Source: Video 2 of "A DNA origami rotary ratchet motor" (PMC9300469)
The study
The authors build a nanoscale rotary device from DNA origami, with no cells involved. A pedestal carrying a triangular platform with three obstacles is fixed to a glass coverslip; a rigid arm about 550 nm long is attached at a central pivot. They track the arm in single particles with and without an external electric field.

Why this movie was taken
It is an example of one particle recorded with the field first off, then on. The alternating (AC) field runs along a fixed, non-rotating axis; for this experiment it is a 5 Hz square wave of 20 V. Left: raw TIRF fluorescence of dyes (Cy5) at the arm tip, with an "off"/"on" field label; the yellow cross is the tracked tip position. Right: cumulative angular displacement (degrees, ×10^4) against original frame number; the dashed line near frame 2,500 (10 s) marks field switch-on. Acquired at 250 frames per s, 13,538 frames, 54.152 s in all. The caption says every second frame was exported, but the file's 4,513 frames suggest every third. No scale bar.

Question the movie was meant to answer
How does the arm's angular position change over time with the field off and with it on?

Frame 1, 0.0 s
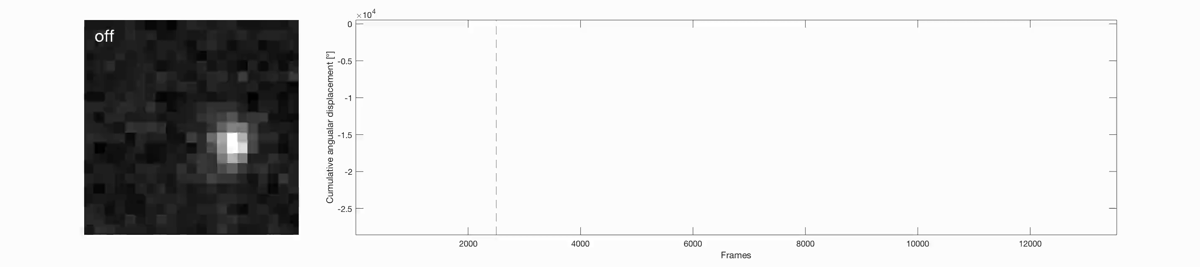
This is a cell-free machine folded from DNA. A pedestal fixed to the glass carries a triangular platform with three obstacles, and a rigid arm about 550 nm long swivels on a central pivot. Cy5 dyes label only the arm tip, so the tip reports the arm's angle while the pivot and platform stay dark.

With no field, thermal collisions with water are the only drive. The arm should jitter in the energy wells between obstacles and occasionally hop over a barrier, clockwise or counterclockwise, with no lasting preference at equilibrium. DNA is negatively charged, so a field pulls on the long arm. A field alternating along a fixed axis has no rotational sense of its own, so sustained one-way turning would mean that the motor's own asymmetry, in its shape or its orientation to the field, rectifies Brownian motion, as in a ratchet. The experiment tests this by switching the field on at 10 s.

At present the field is off and the arm is held at one angle, or moves little within this 4 ms exposure, because its tip forms one compact spot rather than an arc. The displacement record is still empty, so one frame cannot show whether the arm is resting in a well or about to hop.

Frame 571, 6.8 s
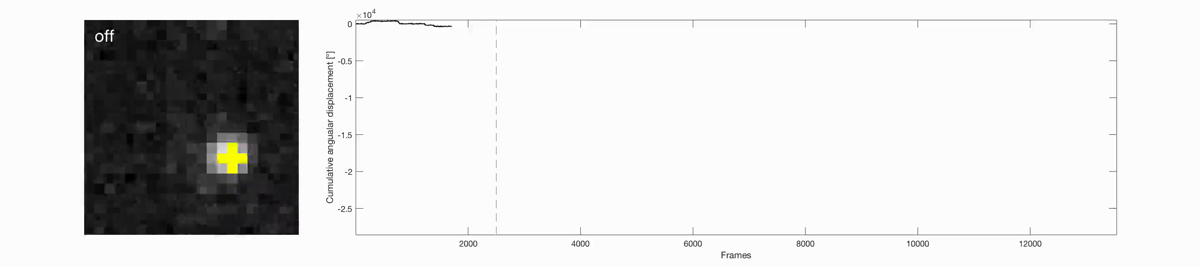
With no field, the arm wanders as a passive Brownian rotor. The cumulative trace climbs by roughly one turn in the first seconds, stays flat until about 3 s, drops back near zero, then steps down again to end about 350° negative. Net rotation is thus only about one turn in 6.8 s, with steps in both senses.

The arm spends most of its time within a broad sector of about a quarter turn, but it also visits the opposite side of the pivot. It crosses there during the turns near 1 and 3 s, and it rests there from about 5.0 to 5.5 s before completing the next turn. That full turn is therefore made of two half-turn hops. This fits an energy landscape with one deep, broad well and a shallower one opposite it, rather than three equal wells set by the three obstacles. A similar DNA rotor shows two preferred orientations half a turn apart, traced mainly to slight bending of its base plate [PMC11066961].

The small negative offset is no evidence of a motor: an unbiased random walk readily strays this far. It is the baseline for the driven phase.

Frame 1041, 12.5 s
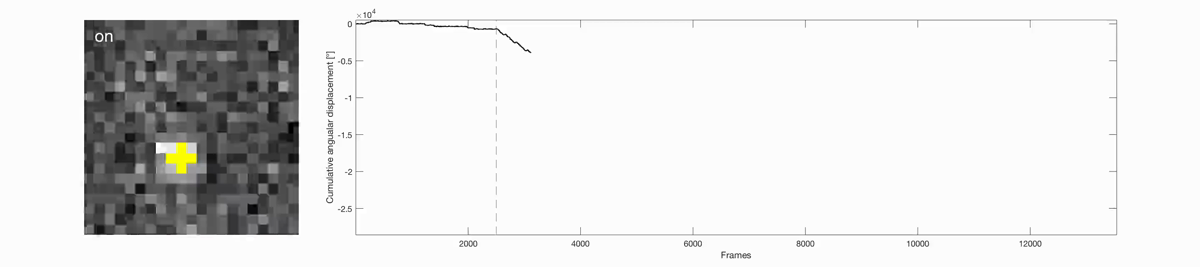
The alternating field has turned the passive rotor into a one-way motor. In the last seconds with the field off, the arm slipped about one more turn negative, pausing half a turn away at about 8.0–8.4 s, and ended near -700°. From switch-on at 10 s the trace bends abruptly and reaches about -3,800° by 12.5 s: more than eight turns, or about 3.4 turns per second, counterclockwise as viewed.

The arm now flips from one side of the pivot to the other about every 0.1 s, and this swing repeats at 5 Hz, the frequency of the field. No such rhythm exists before switch-on. The field thus throws the negatively charged arm back and forth along one axis.

Alone, that should only rock it. Net rotation in one sense suggests that the arm tends to leave each end of its swing over the same favoured barrier, because the field adds to an uneven energy landscape, with thermal kicks helping. The gain averages about 245° per cycle, so probably not every cycle completes a turn. The immediate onset makes chance drift unlikely, though both phases trend negative.

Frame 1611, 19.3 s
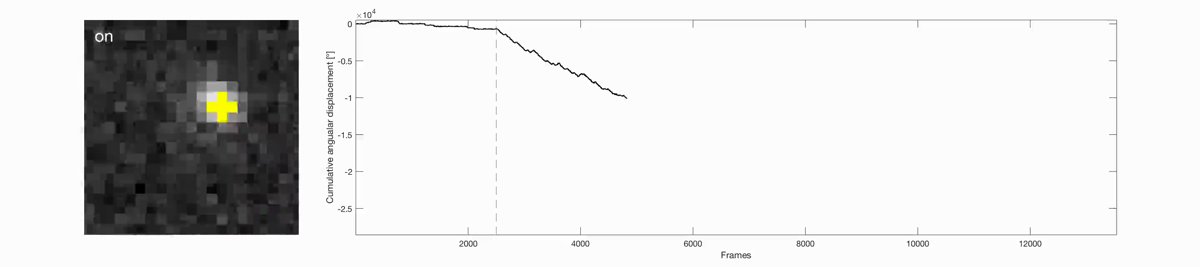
The motor keeps turning in the same sense, but noisily, as expected of a ratchet working against thermal noise. The cumulative angle falls from about -3,800° to -10,100° in 6.8 s, roughly 17 more turns. That makes about 26 turns since switch-on, far beyond the field-off wandering. The arm tip appears at angles spread all around the pivot.

The mean rate is now near 2.5 turns per second, below the initial 3.4. The loss comes partly from brief pauses and backward slips, the clearest near 16 s, when the arm gives back up to about a turn before resuming.

The arm still swings across the pivot in nearly every half field cycle, so its rocking stays locked to the 5 Hz field. What varies is the outcome of each swing: the average gain is only about half a turn per cycle. Probably the arm completes the turn over the favoured barrier in some cycles, and in others returns the way it came or is kicked back over the wrong barrier. The field therefore sets the rhythm firmly but the direction only as a bias.

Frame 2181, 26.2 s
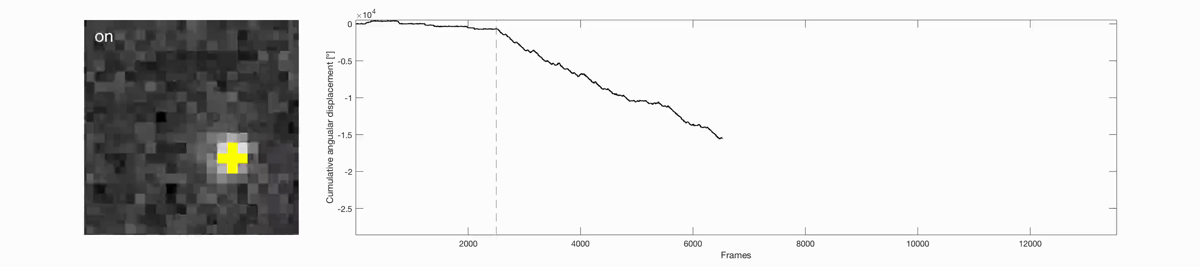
The motor works in bursts: it stalls for about two seconds, recovers, and turns on in the same sense. From roughly 19.5 to 21.7 s the cumulative angle hovers near -10,500°, gaining only about a turn in some 11 field cycles. It then falls steeply, from 22.3 s, to about -13,700° by 24 s, pauses again for about a second, and reaches -15,450° by 26.2 s.

The overall rate is about 2.2 turns per second, but the bursts run near 4–5, at least as fast as just after switch-on. The lower average therefore reflects interruptions more than a weakening drive. In a burst the arm gains 0.8 turn or more per cycle, so probably most field cycles carry it forward over a barrier.

During the stall the arm is not held in place. Its tip repeatedly crosses from one side of the pivot to the other, though the swings are typically smaller than in the bursts. This argues against firm sticking to the platform or glass. Probably the field still rocks the arm, but forward crossings fail or are undone.

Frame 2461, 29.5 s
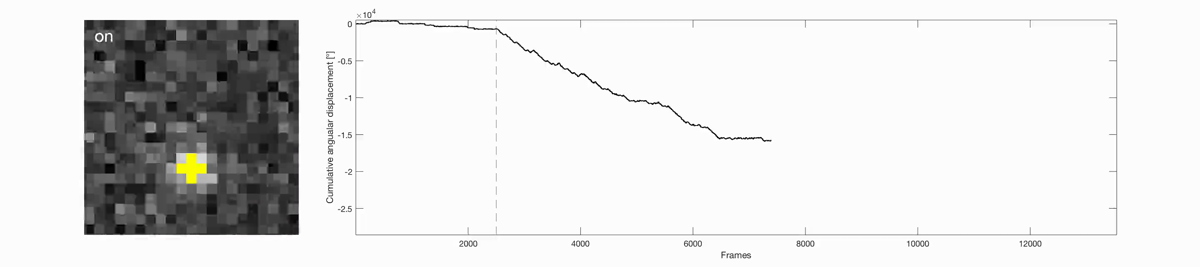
The motor stalls for the second time, although the field stays on. From about 26 to 28.9 s the cumulative angle holds near -15,500° for roughly 14 field cycles. It then slips about 300° further in the driven sense, a little less than one turn, and holds again near -15,800°.

The arm is not stuck. Through the plateau its tip swings repeatedly between two angles about 100° apart, often changing over within 0.1 s, half a field cycle. Part of this motion repeats at 5 Hz, though less regularly than when the motor was turning fast. The field therefore still drives the arm, which probably rocks between two barriers, or between neighbouring wells, and returns the way it came without completing the turn. For this pause, that argues against firm adhesion to the glass, though a loose or intermittent snag remains possible.

What varies is probably the chance of crossing the forward barrier, since the flat trace shows no sustained reversal. After about 42 turns since switch-on, the late step alone cannot show whether fast turning has resumed.

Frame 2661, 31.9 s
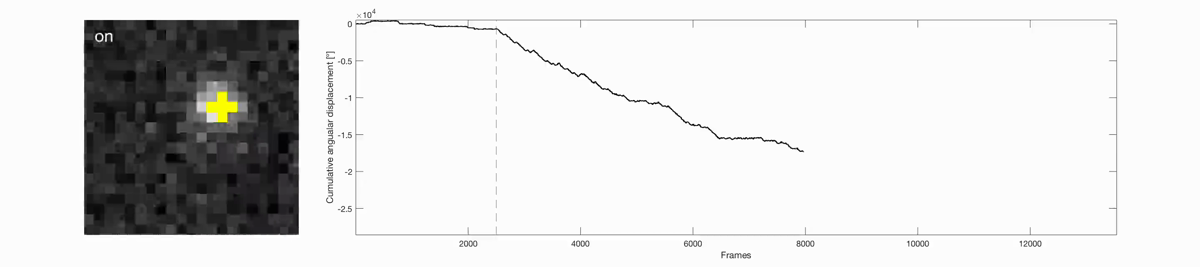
The motor escapes its second stall and turns again in the same sense. The cumulative angle goes from about -15,800° to -17,350°, roughly four turns in 2.4 s, making about 46 since switch-on. The recovery is uneven: until about 30.7 s the arm gains only one and a half turns, by 31.1 s it advances about one and a half more in a short burst, then it pauses until 31.4 s before advancing again. As turning resumes, the arm tip again flips across the pivot about every half field cycle, wider than in the stall.

Recovery under the unchanged field argues against permanent sticking or damage. Probably the arm at last crossed the barrier confining it, and the drive could bias successive hops again.

The burst approaches one turn per field cycle. The rhythm of the swings differs little between burst and pause, since the arm keeps swinging widely while the trace is flat at 31.1–31.4 s. What differs is whether the arm finishes the turn or swings back.

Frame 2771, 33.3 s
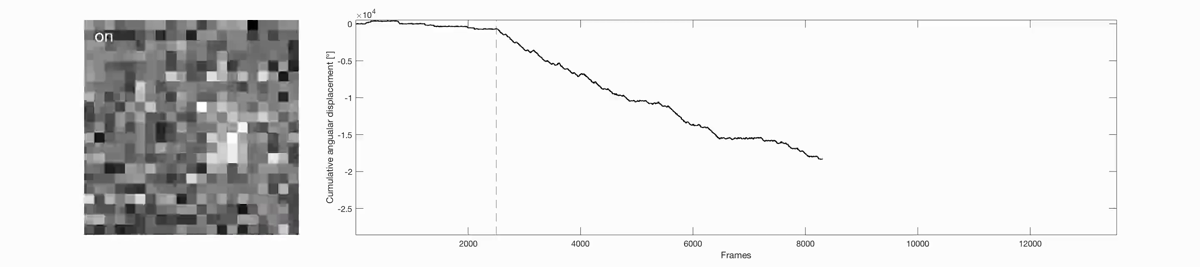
The motor turns on in the same sense, with a short burst and then a pause. The cumulative angle falls from about -17,300° to -18,000° by 32.4 s, roughly two turns at near 4 turns per second, as in earlier bursts. It then holds for about two field cycles while the tip moves among neighbouring angles on one side of the pivot. The trace slips onward to about -18,300°, making about 49 turns since switch-on. This pause fits another brief failure to cross the forward barrier.

Between 32.8 and 33.0 s the arm tip's Cy5 signal drops abruptly toward the background, and at 33.3 s a faint spot remains but has no tracked position. Some dyes have probably bleached or gone dark temporarily; the tip could also have tilted out of the thin TIRF layer. The drop says little about the motor's drive, but noisier localisation makes the last few hundred degrees less certain.

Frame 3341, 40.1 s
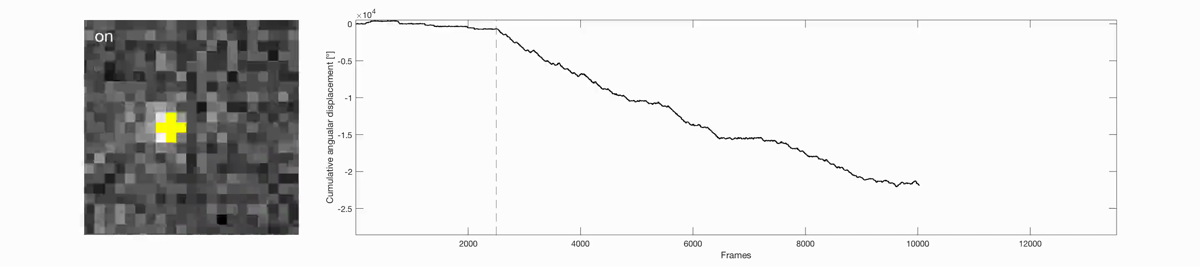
The motor first turns steadily, then loses its bias without freezing. From 33.3 to about 36 s the cumulative angle falls from about -18,450° to -20,850°, nearly seven turns at about 2.5 per second. Over the next 4 s it gains only about three more, ending near -21,800°, about 59 turns since switch-on.

Unlike the flat second stall, this slow phase includes a forward slip to about -22,000° near 38.5 s and backward runs of up to one or two turns. The arm still swings widely across the pivot, and about half of that motion repeats at 5 Hz, as during the fast turning just before. The field's grip on the arm is therefore not lost; forward and backward crossings nearly cancel. The platform or arm may have shifted relative to the field, altering the energy landscape; a chance run of failed steps is also possible.

The tip's Cy5 signal stays at about half its level before 32.8 s, with scatter between exposures but no sustained recovery. Loss of some dyes by bleaching is the likeliest cause, and it makes small steps in the trace less certain.

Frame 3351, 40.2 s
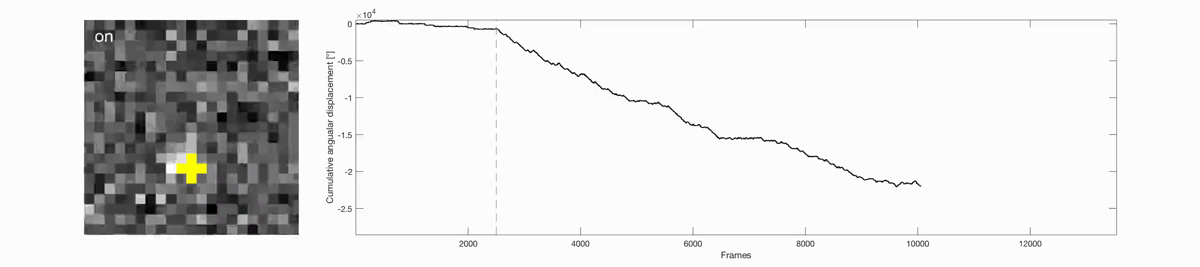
The arm steps in the driven direction within about 0.1 s, roughly the time the field holds one polarity before reversing. Its tip moves from one side of the pivot to a clearly different angle, and the cumulative trace slips by some 100–250°, to about -22,000°. This is less than one full turn, so the total stays near 59 since switch-on.

Probably the arm was swept across its well, or carried over one barrier toward the next, when the field changed polarity. The field's phase is not shown, so a thermal kick in the same direction would look identical.

The tip is still mobile, which supports the earlier reading that this slow phase is not firm sticking. However, the step only brings the arm back to an angle it had already reached near 38.5 s, and it is no larger than the recent backward runs. It therefore does not show that the forward bias has recovered.

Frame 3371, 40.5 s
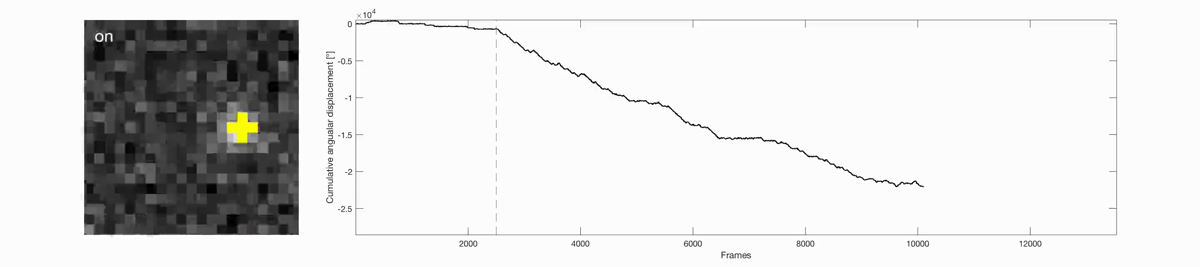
The arm dwells, swings once, then dwells again, as a ratchet moving between neighbouring wells would. Its tip stays near one angle from 40.2 to 40.3 s, shifting only slightly. By 40.4 s it has swung about a third of a turn counterclockwise as viewed, taking the pivot to lie near the centre of the particle. The cumulative angle slips by only about 100° to near -22,100°, so the short route, in the driven sense, is likelier than a longer path the other way. The total remains about 59 turns since switch-on.

A swing of this size may carry the arm over one barrier, although field-driven rocking within a broad well would look the same. The interval covers about one field cycle, and the field's phase is not shown, so neither a field reversal nor a thermal kick can be named as the trigger of this one swing. Bias has not yet clearly recovered: the trace has only returned to about its lowest earlier level.

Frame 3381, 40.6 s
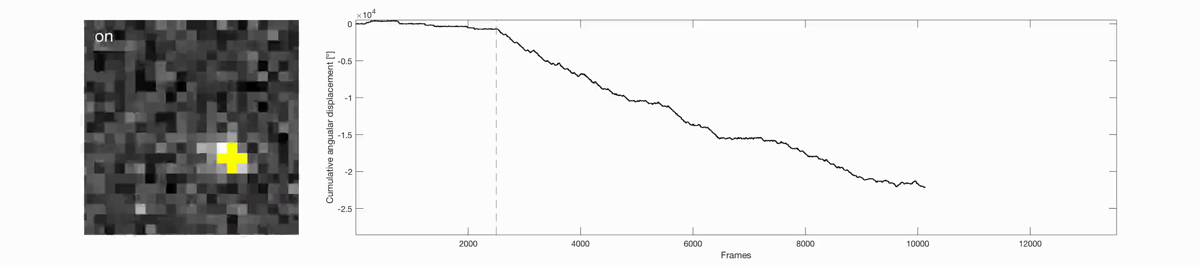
The arm now moves slightly back, against the driven sense. In under 0.1 s, at most about half a field cycle, its tip shifts roughly 40° clockwise as viewed, taking the pivot to lie near the centre of the particle, whereas the motor's net rotation is counterclockwise. The cumulative angle shows no net advance, staying near -22,100°, so the short path is likelier than most of a turn the other way. The total is still about 59 turns since switch-on.

A 40° move is smaller than the swings the field drove during the second stall. The arm has therefore probably only settled or rocked within a broad well, pushed by the field or by a thermal kick, without crossing a barrier. It gives no support to a returning forward bias; only a further sustained descent of the trace would show that.

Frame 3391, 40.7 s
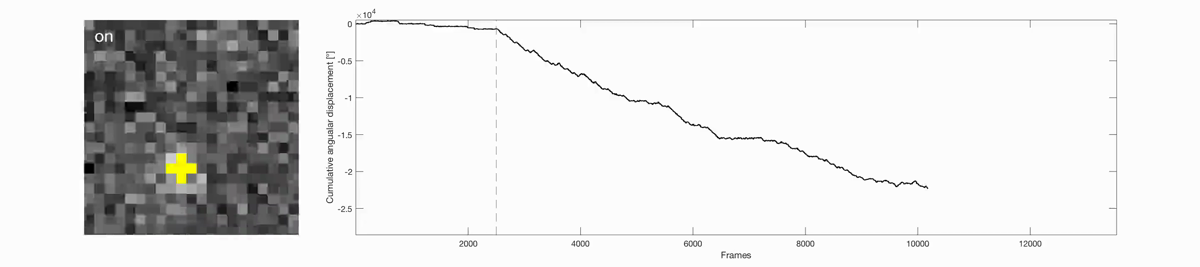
The arm makes a large step in the driven sense. Its tip first dwells near one angle, then within about 0.1 s, roughly half a field cycle, appears some 90–100° further clockwise as viewed. The motor turns counterclockwise, and the cumulative trace drops by about 200° to a new low near -22,280°. The arm has therefore most likely gone the long way round, about three quarters of a turn counterclockwise, rather than a short way back. The total is now about 60 turns since switch-on.

Such a sweep cannot be rocking within one well, so the arm has probably crossed at least one barrier in a single polarity of the field. Swings of at least half a turn per half cycle were common in the fast bursts, so this one hints that forward bias is returning, although one favourable thermal kick could do the same. The Cy5 signal was barely above background during the dwell, so the tracking, and with it the route, carries some doubt.

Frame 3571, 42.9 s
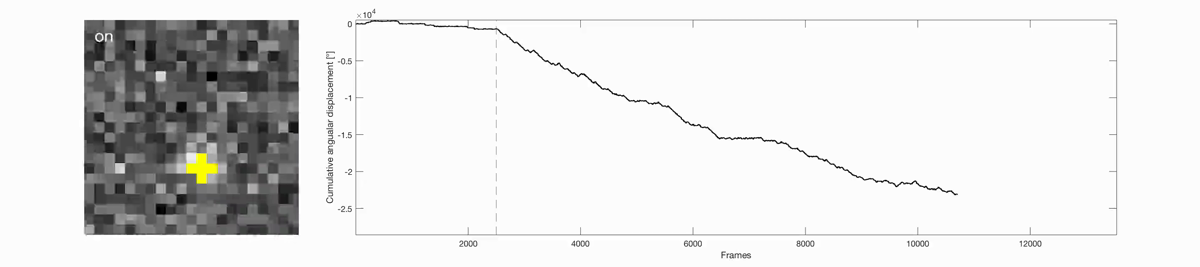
The motor recovers its forward bias, though weakly. The cumulative angle falls from about -22,280° to -23,100°, some two and a third turns in 2.2 s, making about 62 since switch-on. This is a sustained descent, and it carries the trace well past its low near 38.5 s.

The arm advances in short runs, with a reversal of about 200° near 41.3–41.5 s and a smaller one near 42.2 s. Its tip flips from one side of the pivot to the other in nearly every half field cycle from 41.1 to 41.7 s, including during the reversal. The field therefore drives the arm as regularly as in faster stretches, and only the balance of forward and backward crossings has changed.

The gain is only about 80° per field cycle, against 0.8 turn in the fast bursts. Probably forward crossings now outnumber backward ones only modestly, perhaps because the energy landscape has shifted or by chance. The tip's Cy5 signal remains weak, so single small steps are less certain than this overall descent.

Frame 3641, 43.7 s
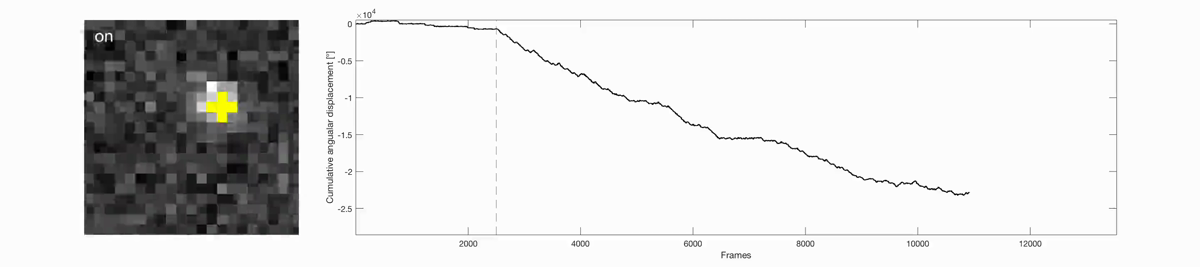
The motor loses its forward gain again, though the arm stays mobile. The cumulative angle holds near -23,100° and then rises, giving back about 300° (less than a turn) over the last two field cycles. The total remains near 61–62 turns since switch-on.

The tip first rocks to either side of one angle, and up to 43.3 s moves about 70° counterclockwise as viewed, a small step in the driven sense. By 43.4 s it has swung back clockwise by more than a third of a turn. It moves on a little until 43.6 s, then swings clockwise again to another side of the pivot by 43.7 s. The rise in the trace agrees with this clockwise, backward route. These wide excursions make firm sticking unlikely. Probably the arm crossed barriers in the wrong sense in successive field cycles, because the bias per cycle is now weak against thermal kicks.

Samples are about half a field cycle apart, so the exact route is uncertain, and the tip is faint. A reversal this small does not show that the bias has changed sign.

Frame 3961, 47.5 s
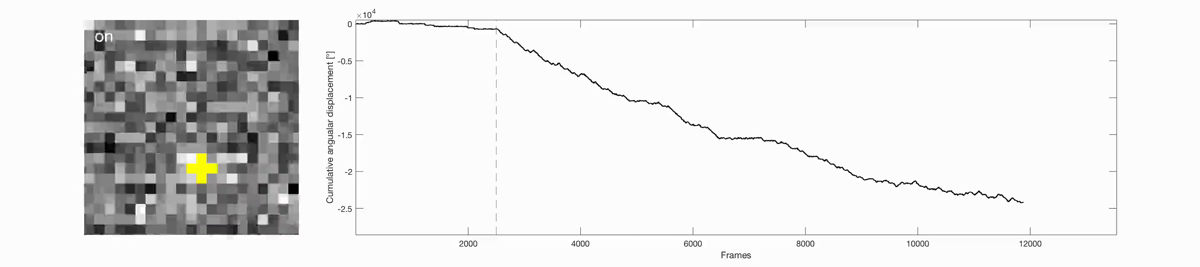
The motor regains a weak forward bias, advancing by forward runs that are partly undone. From its backward excursion near -22,800° the cumulative angle falls to about -24,200° in 3.8 s, nearly four turns in 19 field cycles, making about 65 since switch-on. Repeated backward runs, each of about one turn, interrupt the descent near 44.2, 45.7 and 46.7 s.

The gain of some 70° per cycle resembles the weak recovery after 40.7 s and is far below the 0.8 turn of the fast bursts. The arm is not stuck: its tip crosses the pivot repeatedly, and about half of its motion still repeats at 5 Hz. Between crossings it often lingers for several samples in the broad sector it favoured with the field off, as at 44.5–44.9 and 45.7–46.0 s. Probably some field cycles fail to pull it out of that well, and when it leaves, forward crossings only narrowly outnumber backward ones. A shifted energy landscape could cause this.

The tip's Cy5 signal barely exceeds background in several frames, so some of the smaller reversals may be localisation error.

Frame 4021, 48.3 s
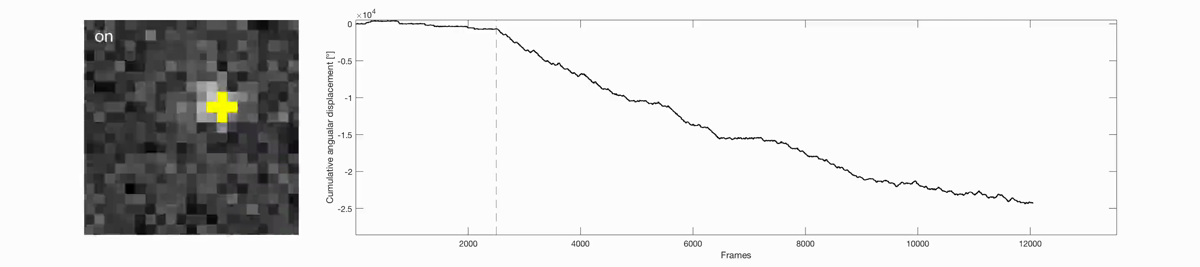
The arm swings between opposite sides of the pivot with little net gain: the cumulative angle stays near -24,200° until 48.2 s, about three and a half field cycles, and only starts to fall as the interval ends. The total remains near 65 turns since switch-on.

The tip alternates across the particle from 47.5 to 47.9 s, changing sides about every 0.1 s. It lingers on one side until 48.1 s and has crossed again by 48.2–48.3 s. The alternation matches the field's half cycle and continues the 5 Hz rocking of the preceding seconds, so the arm is not stuck and probably follows the field in most half cycles. Since the trace is flat, it mostly swings back the way it came, or forward and backward hops cancel.

The tip's Cy5 signal is somewhat stronger on one side of the pivot than on the other, as it was even before the field was switched on. This dependence probably reflects the arm's angle, through a tilt in the thin TIRF layer or uneven illumination, rather than anything the field does.

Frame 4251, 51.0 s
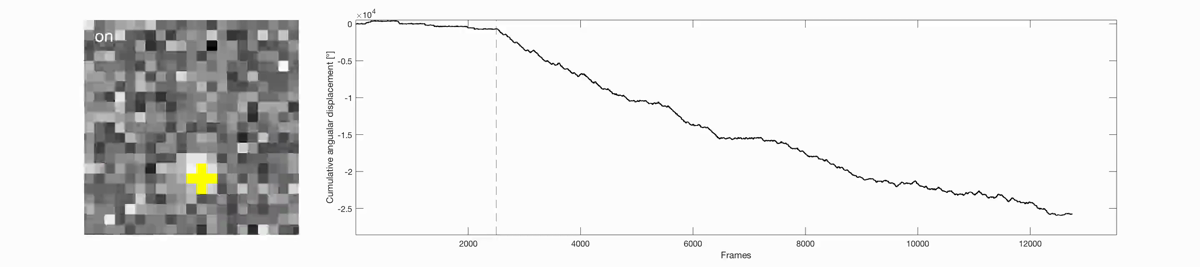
The motor briefly returns to fast turning, then stalls. The cumulative angle falls from about -24,400° to -25,800° by roughly 49.5 s, some four turns, making about 70 since switch-on. Most of this comes in two short runs, before 48.7 s and again after 49.1 s, each near 4 turns per second as in the early bursts. The arm can therefore still advance in most field cycles, which weakens my idea that a lasting shift in the energy landscape caused the slow phase since 36 s.

The stall that follows differs from the earlier ones. Until about 49.8 s the tip keeps flipping across the pivot with the field, but then the flipping stops. The arm rests on one side of the pivot for about 0.7 s, crosses once near 50.5 s, and stays on the other side to 51.0 s. Such slow hops between two opposite sectors resemble its behaviour before switch-on. The field label still reads on, yet the field may no longer be reaching or driving the arm; a sudden hindrance to the arm is also possible.

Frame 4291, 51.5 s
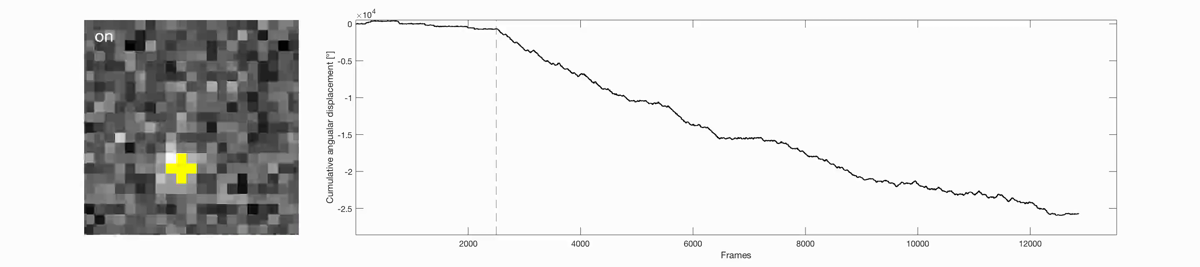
The arm drifts within one sector without advancing, prolonging the stall that began near 49.5 s. The cumulative angle stays close to -25,700°, perhaps rising by about 100°, so the total remains near 70 turns since switch-on. The tip covers about 90° on one side of the pivot, taking the pivot to lie near the particle's centre, and stays on that side throughout.

This is the broad sector in which the arm spent most of its time before the field came on, and the spread of angles is also similar. A driven arm would be expected to flip across the pivot several times in these two and a half field cycles, as it did before 49.8 s. The movements are therefore better explained as thermal wandering inside a well than as rocking by the field. The label still reads on, so the movie does not say why the drive has no visible effect.

The Cy5 signal scatters strongly between exposures, so small shifts of the tip partly reflect localisation noise.

